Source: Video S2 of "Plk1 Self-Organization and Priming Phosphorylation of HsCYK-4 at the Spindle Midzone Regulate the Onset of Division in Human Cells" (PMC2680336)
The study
The authors use chemical genetics in human retinal pigment epithelial (hTERT-RPE1) cells to ask how the activity and location of Polo-like kinase 1 (Plk1) affect cell division. The cells lack normal PLK1 and live on an analog-sensitive version (Plk1as), which the drug 3-MB-PP1 blocks. A second, drug-resistant Plk1 construct can be added.

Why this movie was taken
These are Plk1as/catC4 cells. Their second construct is the Plk1 catalytic domain, without its own targeting domain (the Polo-box domain), fused to HsCYK-4, a spindle midzone protein. A companion movie shows cells with the untethered catalytic domain. Cells were held in prometaphase with monastrol, released for 60 min, then given 3-MB-PP1 and filmed. Single panel, phase contrast, with no fluorescent marker shown; grey levels reflect optical density and cell edges. The printed clock runs from -10 to 118, about 2 units per frame, probably minutes; the legend puts drug addition and the start of imaging at 00, so the negative times are unexplained. No scale given.

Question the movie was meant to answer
With only the tethered kinase active, how does the shape of each cell change as it leaves mitosis, and when?

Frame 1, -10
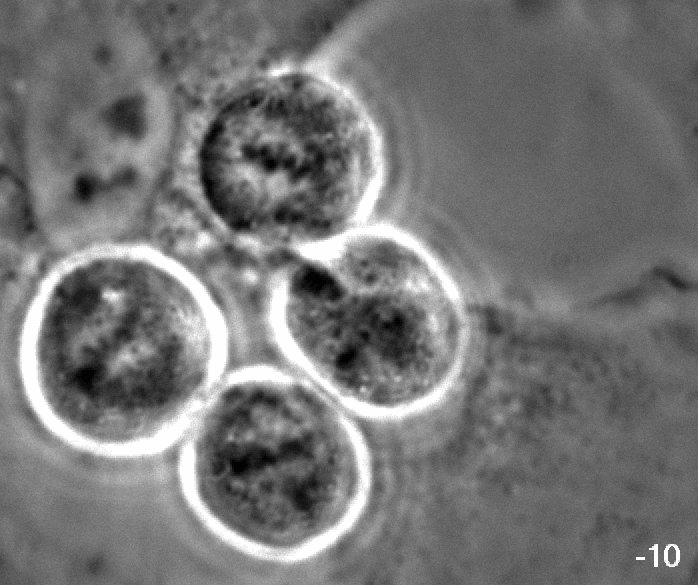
These are RPE1 cells about to leave mitosis, when each must turn chromosome separation into a cleavage furrow at its equator. In human cells, work elsewhere shows that Plk1 gathers on the anaphase midzone and phosphorylates CYK-4. This lets CYK-4 recruit the exchange factor Ect2, which activates RhoA at the nearby cortex to assemble the contractile actomyosin ring. Blocking Plk1 at anaphase normally prevents furrowing. Here 3-MB-PP1 should silence Plk1as, leaving only the catalytic domain carried by CYK-4, so the cells test whether kinase activity delivered to the midzone can support furrowing without the Polo-box domain.

Four cells are still rounded, with the stiff, detached-looking outline of mitosis, beside flat interphase neighbours, one with a nucleus containing dense nucleoli. The lowest cell holds its chromosomes in a dense bar across its middle, and the uppermost has a more ragged bar, so both have probably rebuilt bipolar spindles after monastrol release and reached metaphase. The left cell's chromosomes are less clearly arranged. The right cell has a one-sided notch beside dense material, which could be an early furrow, a bleb or overlap with its neighbour; one frame cannot decide. No cell shows two clearly separated chromosome masses with a furrow between them.

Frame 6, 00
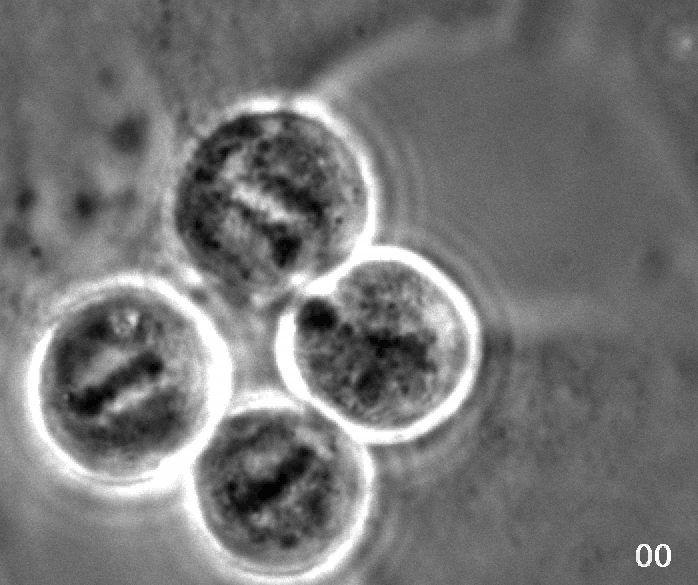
The cells are finishing chromosome alignment, the last step before anaphase. In the left cell, the scattered chromosomes gather within a few minutes into a sharp straight plate, as expected when kinetochores become bi-oriented on a spindle rebuilt after monastrol. The lowest cell keeps its plate, now tilted differently, so its spindle has probably turned. The uppermost cell's ragged bar tightens as well; at 00 a pale band lies beside it with dense material on both sides, which could be the start of sister separation, but the focus shifted in this frame, so I would not call anaphase yet.

The right cell's notch becomes shallower rather than deepening, which argues against the early furrow I considered; its chromosomes still form no clear plate.

If drug addition is at 00, Plk1as was probably still active throughout this alignment, and the jump in focus and position would fit handling of the dish. The test of the tethered kinase therefore starts with cells at or near metaphase.

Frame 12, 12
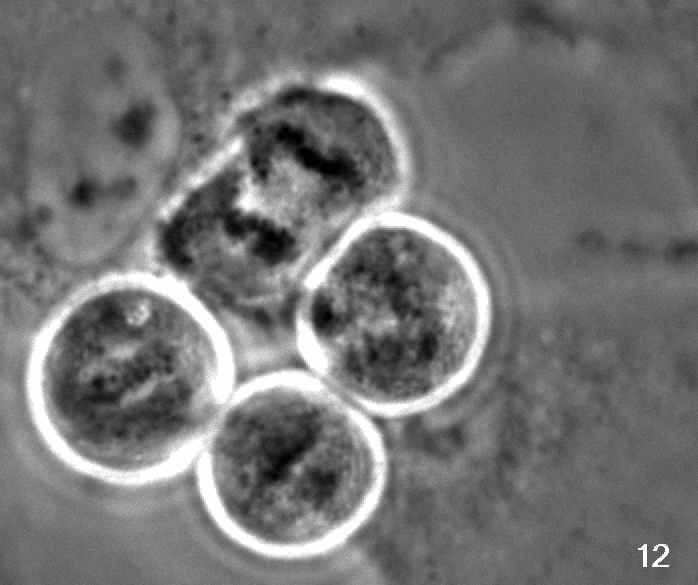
The uppermost cell has entered anaphase and is beginning to furrow. The pale band at 00 was therefore sister separation: within about 2 clock units two parallel chromosome plates stand apart, with a clear interzone between them where organelles are probably excluded by spindle microtubules. The plates then move apart more slowly while the cell lengthens along the spindle axis, consistent with spindle elongation and loss of mitotic rounding. By 10 its cortex indents midway between the plates, and by 12 that side is clearly notched. The opposite side also bends inward, but there the neighbouring cell may be pressing on it.

An equatorial indentation about 10 units after anaphase onset is what midzone-tethered kinase would produce if it primes CYK-4 to recruit Ect2 and activate RhoA. However, anaphase began around drug addition, so Plk1as may have contributed before it was inhibited.

The lowest cell keeps its plate. The left cell's plate blurs only at 12, and the right cell's chromosomes remain unclear; tilt could explain both.

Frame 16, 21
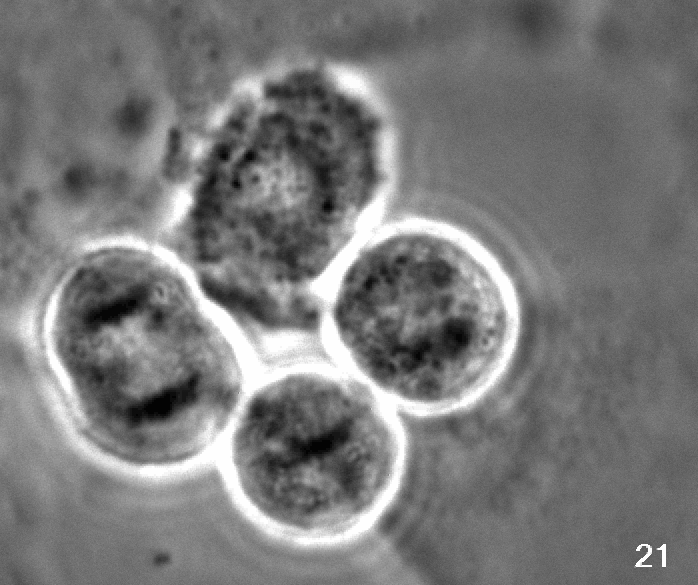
The left cell now gives the cleaner test, because it enters anaphase well after drug addition. Its sisters separate by 14, with a pale interzone opening between them. By 21 they are two compact, parallel plates, so the blurred plate at 12 was probably the eve of anaphase rather than just tilt. The cell is still nearly round at 14 to 16, then lengthens along the spindle to about 1.3 times its width at 19 and almost 1.4 times at 21, and its cortex draws in slightly midway between the plates. That is where CYK-4-tethered kinase could promote Ect2-RhoA signalling, but this shallow waist might also come from elongation alone.

The uppermost cell does not complete its cleavage. Its notch is still present at 16, fills out by 19, and by 21 the cell is a broad oval with no clear furrow or plates. Its furrow has probably regressed, although spreading, tilt and a focus change could hide a remaining one.

The right cell shows two dense bands around 16 to 19 but does not lengthen as the left cell does, so a tilted plate seen partly from its face is at least as likely as anaphase. The lowest cell remains in metaphase.

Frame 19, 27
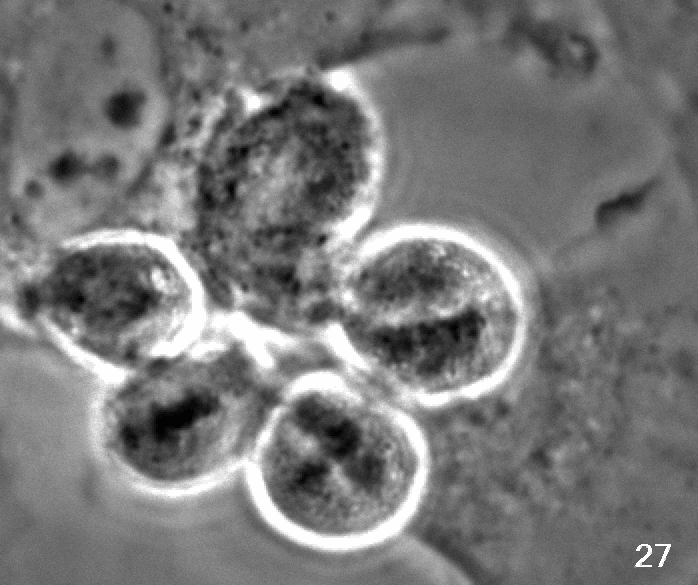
The left cell now carries out cytokinesis, which settles the doubt about its shallow waist: this is active furrow ingression, not just elongation. The waist deepens from both sides by 22. By 24 it is a sharp cleft midway between the chromosome masses, and by 27 two rounded lobes are separated by a narrow boundary. The furrow takes about 6 units to close most of the way, starting soon after anaphase. As anaphase began about 12 to 14 units after drug addition, this fits CYK-4-tethered kinase promoting Ect2-RhoA signalling and actomyosin contraction where the midzone would lie. Residual Plk1as activity cannot be excluded here. The lobes may still share a bridge, so I would not call abscission.

The right cell now shows one straight dense plate with a pale band along its inner side, much as the left cell's plate was flanked by pale bands before its anaphase. It is still round and has no second plate, so the two bands at 16 to 19 were more probably a tilted metaphase plate than separated sisters. The lowest cell holds its plate until 24; at 27 its chromatin looks crossed, as if the spindle were turning or tilting, with focus also changing. The uppermost cell's outcome remains uncertain.

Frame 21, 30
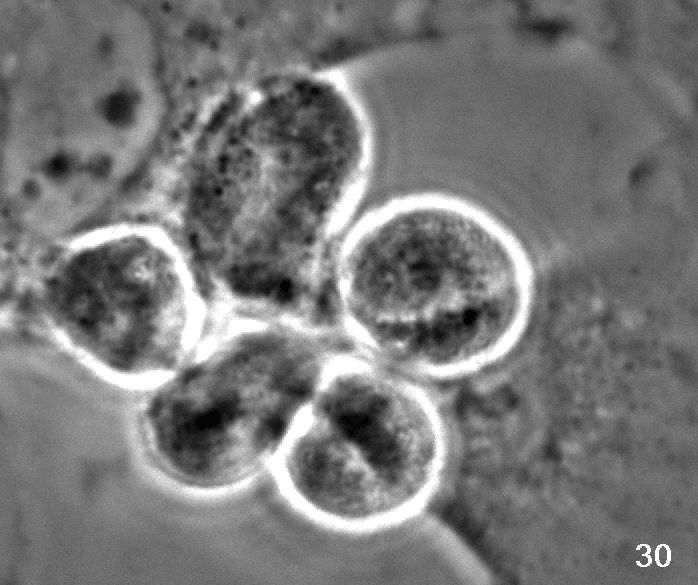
The lowest cell's spindle has probably turned, with its chromosomes still in metaphase. The plate leaned one way at 24 and looked crossed at 27; from 28 it is a single dense bar lying roughly at right angles to its earlier line, and it holds there at 30. A pale slit runs along one side with fainter, uneven material beyond it, but the left cell's plate was flanked by similar pale bands before anaphase. No second compact plate appears, the slit does not widen and the cell does not lengthen, so sister separation is unlikely. In other RPE1 cells, acute Plk1 inhibition raises cortical NuMA and tilts metaphase spindles (PMC6240335), so silencing Plk1as could promote such turning here; neighbours could also have rolled the whole cell. By 30 its cortex shows a small notch near one end of the slit. The left cell's lower daughter is pushing against that side, so pressure explains it better than early furrowing.

The left cell's daughters stay distinct: the lower one lengthens and shifts toward the lowest cell while the other becomes more angular. The furrow therefore holds for now, although a bridge may remain.

The right cell keeps its plate and pale band, round and unfurrowed. The uppermost cell stretches without a clear boundary across it, which still favours furrow regression; the dense bar at its lower end may be one chromosome set.

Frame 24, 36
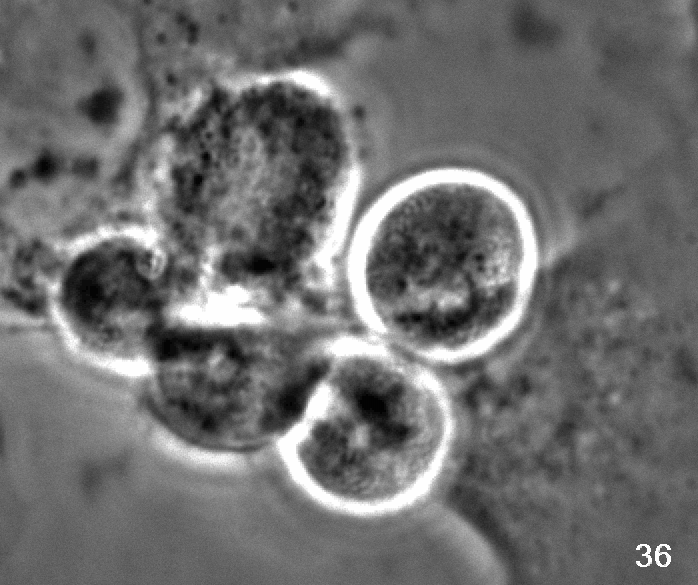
The left cell's daughters are leaving mitosis. The dense chromatin in the lower one fades between 32 and 36, probably as chromosomes decondense and a nucleus reforms, while the daughter spreads against its neighbours and loses its mitotic curvature. The bright edge between the sisters disappears by 36 and dark material meets their junction. Flattening or re-adhesion of the two could do this, but so could a furrow that is reopening, so I would not yet call the division stable.

The lowest cell still shows no convincing anaphase. By 36 a main dense mass and a weaker one lie on either side of a pale patch, but they do not move apart into matching plates and the outline does not elongate. Its notch deepens only where the spreading daughter presses a dense edge into it, while the opposite cortex stays smooth. One-sided furrowing could look similar, but a dent made by the neighbour is simpler.

The right cell also stays round. Its straight plate shifts toward the cortex and becomes a diffuse crescent at 36, with no sister plate on the far side, so it is probably still in metaphase with a displaced or tilted spindle. The uppermost cell broadens without a cleavage boundary.

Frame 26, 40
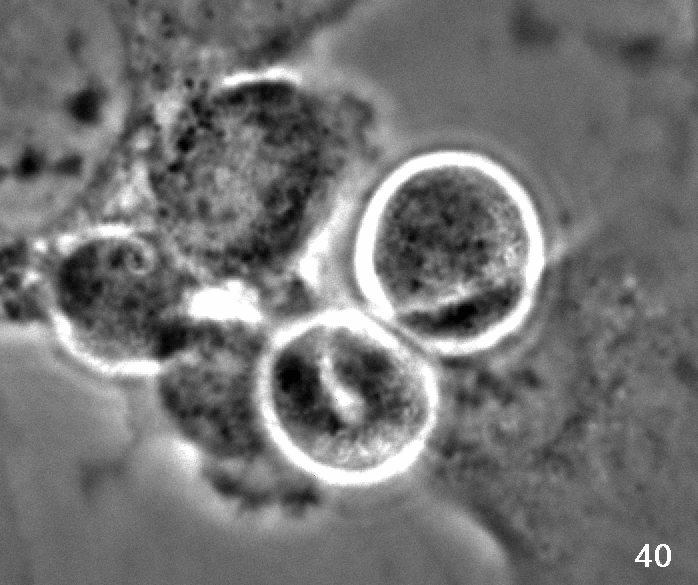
The lowest cell rounds up again as the neighbour pressing on it flattens. Its side notch is lost by 38 and the outline closes into a circle, leaving a narrow bright slit inside that reaches toward the upper cortex at 40, with a dense mass on each side. The slit is nearly as bright as the cell's edge, so it could be a surface fold or the start of a furrow turned toward us. However, the cell does not lengthen along any spindle axis, and the mass beyond the slit lies where the neighbour's dense edge was at 36. A fold trapped as the cell rounded over that edge is therefore at least as likely as cleavage. A round cell in the companion movie, whose catalytic domain is untethered, also shows a brief internal slit without dividing, so the slit alone is not a sign of rescue.

The left cell's lower daughter flattens and extends a ragged margin by 40, as Cdk1 inactivation and renewed adhesion would allow. The sisters' outlines stay pinched apart, but dense material still joins them.

The right cell's crescent sharpens again beneath a thin bright line, so its blurring at 36 was probably tilt or focus. The line resembles the pale band that has lined this plate since 27, and the cortex is not indented. The uppermost cell sends out a thin lamella as one undivided body, again favouring regression.

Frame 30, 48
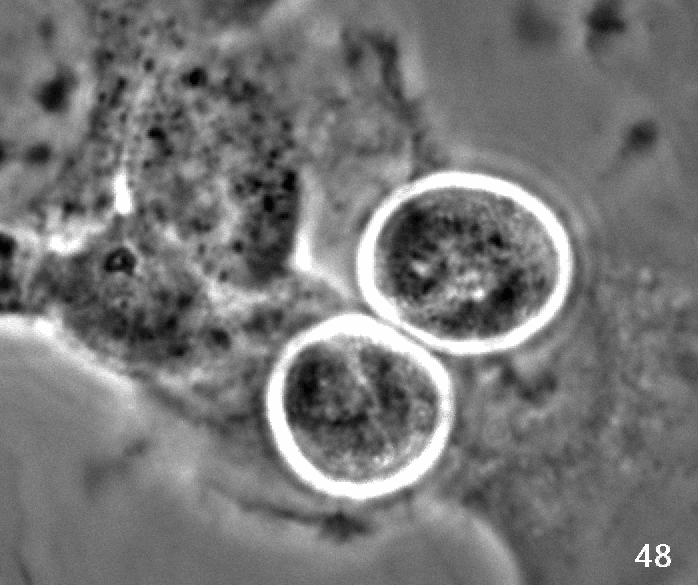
The lowest cell stays in mitosis without cleaving. The slit between its dense masses narrows from 42, is a thin line by 44 and only a faint trace by 46 to 48, while the cortex stays round and unindented. That is what a closing surface fold or a spindle rotating out of view would do; a furrow that began and relaxed is possible, but no waist was ever seen.

The right cell is slightly oval between 42 and 48, only about 1.2 times as long as wide. Its dense crescent persists until 46, then breaks up, leaving dense material toward both ends with a paler middle. The left cell had stretched to almost 1.4 times its width within about 7 units of anaphase, so this small change fits a tilting spindle or a plate losing its order better than spindle elongation. In other human cells Plk1 acting on the astrin-kinastrin complex helps maintain the metaphase plate (PMC7803464), so silenced Plk1as may contribute.

The left cell's daughters flatten as adhesion returns. The bright gap beside their junction closes by 48 and no boundary remains visible between them, so partial re-fusion is as possible as spreading and overlap. The uppermost cell also flattens, its granules dispersing and its lamella widening, still apparently one body. Tethered kinase can therefore start furrows here, but stable division is not yet demonstrated.

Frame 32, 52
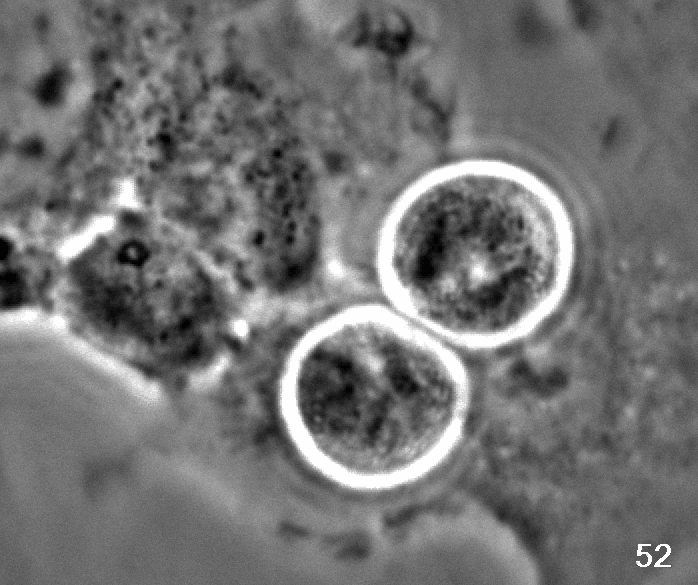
The left cell's daughters look separate again, so the loss of their boundary at 48 was probably overlap rather than re-fusion. The angular daughter pulls its margin inward from 50, and by 52 a bright edge sets it off from the flattened material on the side facing the lowest cell, which I take to be its sister. Actomyosin contraction as it respreads could do this. Retraction of its own thin margin would look similar, and a bridge could persist, so this favours a lasting furrow without proving one.

The right cell goes from slightly oval to round by 52, which argues further against late-anaphase elongation. Its dense chromatin curves around a pale centre, as chromosomes around a monopolar or tilted spindle might, so it may not test furrowing at all.

The lowest cell's pale gap reopens between dense masses without any cortical indentation; rotation or focus explains its comings and goings better than a furrow repeatedly forming and relaxing.

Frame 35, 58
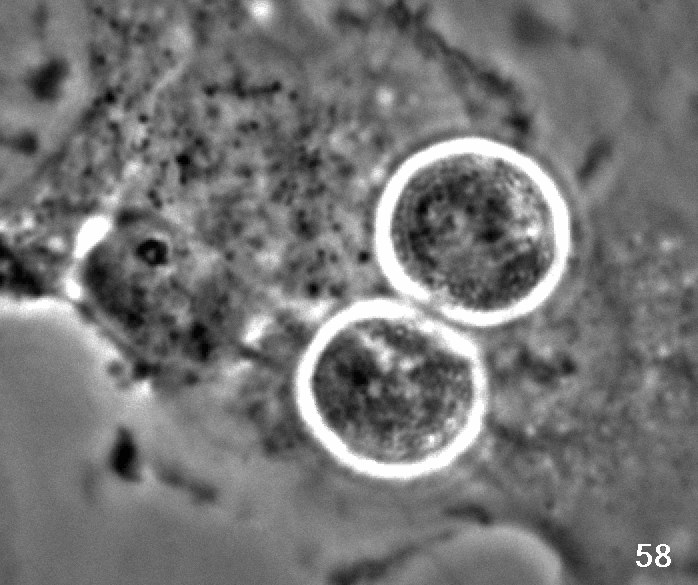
The two round cells are probably still held in mitosis, not progressing through a failed cytokinesis. Both keep the tall, tightly curved outline of high Cdk1 activity. The lowest cell's dense masses blur into mottled material by 54 and stay unpaired to 58, while the right cell's dense material shifts around a pale area that moves from its centre toward one side. Neither makes a furrow or a lasting elongation. The left cell was already flattening about 20 units after anaphase, and nothing of the kind has begun in these two. Plk1as inhibition may have weakened spindle poles or kinetochore attachments, keeping the spindle checkpoint on, a function that CYK-4-tethered kinase might not replace. In HeLa cells already held at metaphase, acute Plk1 inhibition did not prevent anaphase (PMC6240335), so the hold would have to come from attachments incomplete or lost when the drug arrived. The companion movie also has cells that stay round for nearly an hour after drug, so the delay need not come from the tether.

The uppermost cell continues to flatten, its granules spreading into a thin sheet. The left cell's angular daughter also thins along its lower margin, and its bright border toward its sister dims by 58, so lasting separation remains likely but unproven.

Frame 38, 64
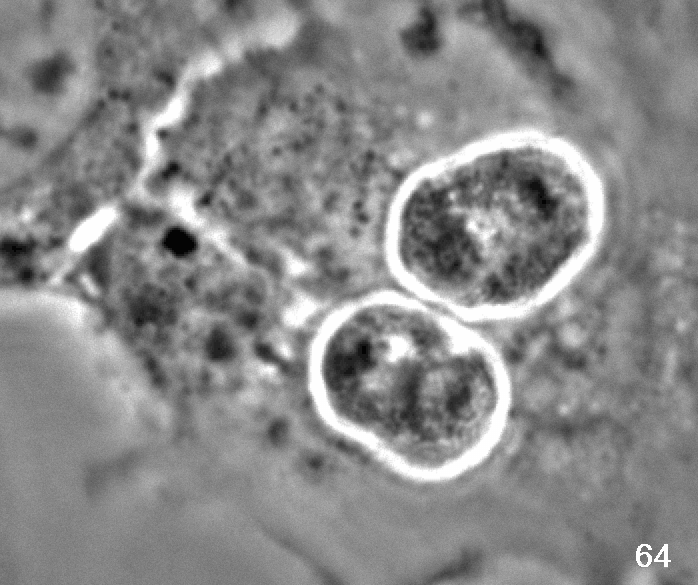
The two cells that stayed round now appear to be leaving mitosis together, so the hold I inferred at 58 was probably a delay. The lowest cell lengthens from 60, and by 62 to 64 its free side draws into a shallow waist, opposite the notch long present beside the right cell. An indentation on both sides, across the long axis, is better evidence of Ect2-RhoA contraction than the earlier one-sided notch. If it is a furrow, it begins about an hour after drug addition, when Plk1as should be blocked, pointing to CYK-4-tethered kinase. Chromosome segregation is still unclear, and cortical distortion during abnormal mitotic exit could look similar.

The right cell elongates too, with dense masses toward both ends of a pale middle, as in anaphase. One flank flattens slightly, but it formed and lost an oval shape before.

Bright borders reopen along the angular daughter and the granular sheet above it from 62. Their margins are probably contracting or retracting, but this does not test the daughters' hidden bridge.

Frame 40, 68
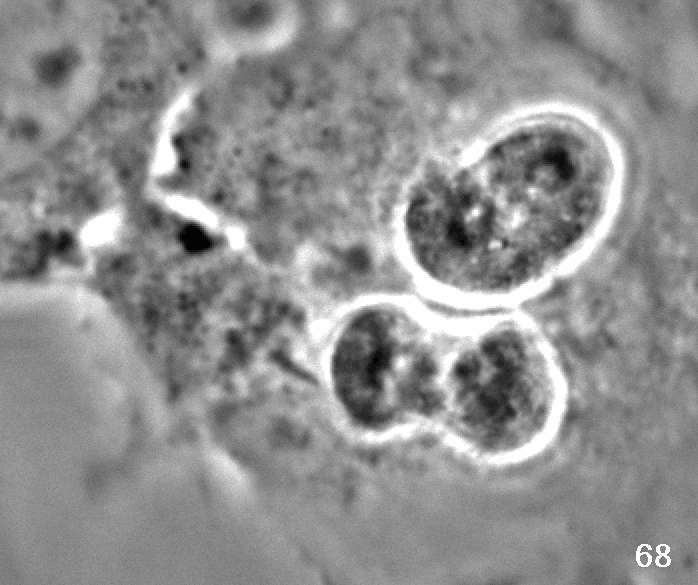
The lowest cell is now in cytokinesis, which turns the tentative waist at 64 into a real furrow. Its cortex draws in from both sides by 66, and by 68 the cell is a dumbbell with dense chromatin in each lobe and a pale boundary at the neck. That pace is close to the left cell's ingression, as expected of a working actomyosin ring. With Plk1as blocked for about an hour, CYK-4-tethered kinase probably supplies the signal to Ect2 and RhoA, although this movie has no untethered control. Some dense material lies beside the cleft, so segregation may be imperfect, or these may be organelles.

The right cell probably follows. A pale slit crosses it between dense masses at 66, and by 68 one flank is notched at that level, with a slighter indentation opposite. Its margin beside the notch is ragged, so blebbing could contribute. Paired masses plus a notch make anaphase likelier than the monopolar arrest I considered at 52.

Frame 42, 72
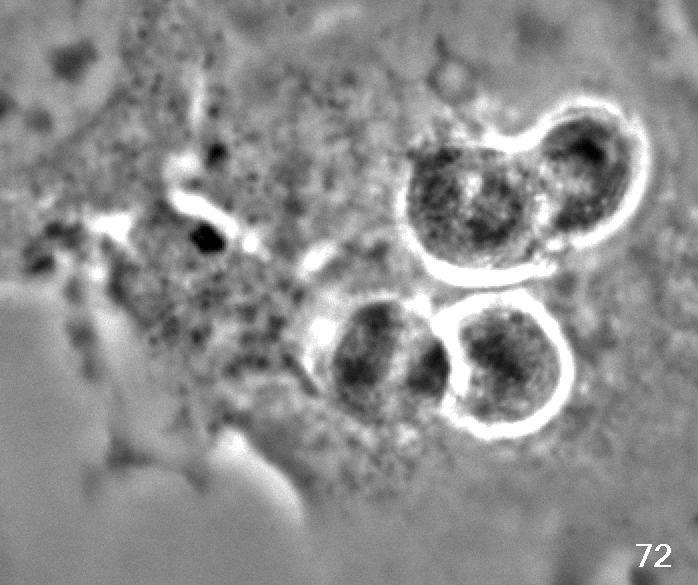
The lowest cell's ring has closed almost completely, and the right cell now clearly follows it into cytokinesis. In the lowest cell the neck narrows to a cleft by 70, and by 72 a continuous bright border separates the lobes, so ingression took roughly 8 to 10 units from the first waist; a thin bridge could remain. One lobe stays tall and round while its sister loses its bright rim, probably because it is respreading sooner. That flatter lobe holds two dense masses with a pale gap, against one in its sister, which suggests uneven segregation, although organelles or a folded nucleus could look similar.

The right cell's waist deepens from both flanks into an unequal dumbbell with dense material in each lobe. This makes the notch at 68 a true furrow, not just blebbing, and overturns my doubt at 52 that this cell would test furrowing. Two furrows starting over an hour after drug addition strengthen the case that CYK-4-tethered kinase can drive Ect2-RhoA contraction.

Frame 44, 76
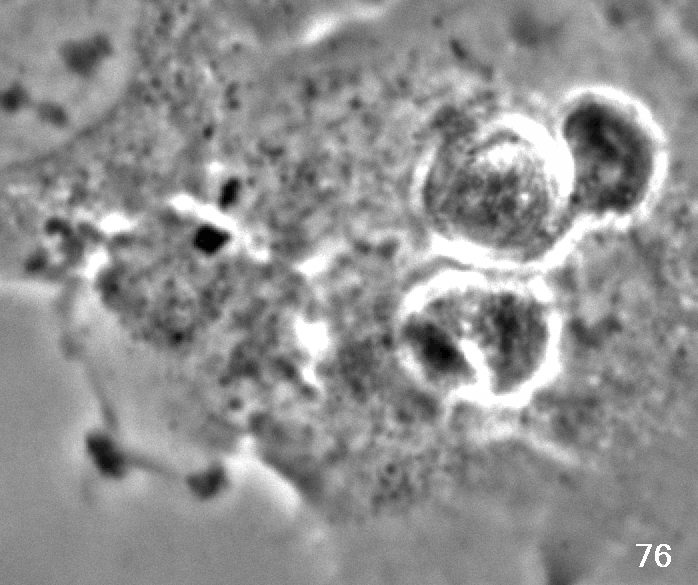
The right cell's furrow keeps constricting, while the lowest cell's halves now behave very differently. In the right cell, the cleft cuts in from the upper flank by 74, and by 76 a bright curved border runs much of the way between two rounded lobes. The opposite flank indents less and material still joins the lobes there, so the actomyosin ring is probably closing unevenly, still consistent with Ect2-RhoA activation by CYK-4-tethered kinase.

In the lowest cell, the flatter lobe's outer dense mass fades into flat material between 72 and 76. That mass lay inside this lobe when its rim was still bright at 68 to 70, so it is not a neighbour's; the lobe is probably respreading as a daughter. The dense mass nearer the neck does the opposite: by 76 one rounded outline encloses it together with the round lobe, and the border between them is reduced to a slit from one side. This outline is larger than the round lobe was at 72, but covers only about 60% of the area of the whole cell before furrowing, so it does not hold everything. The ring may be relaxing and letting some cytoplasm back across, or the round sister may be sliding over part of the flattened one. A multipolar division into three portions is also possible.

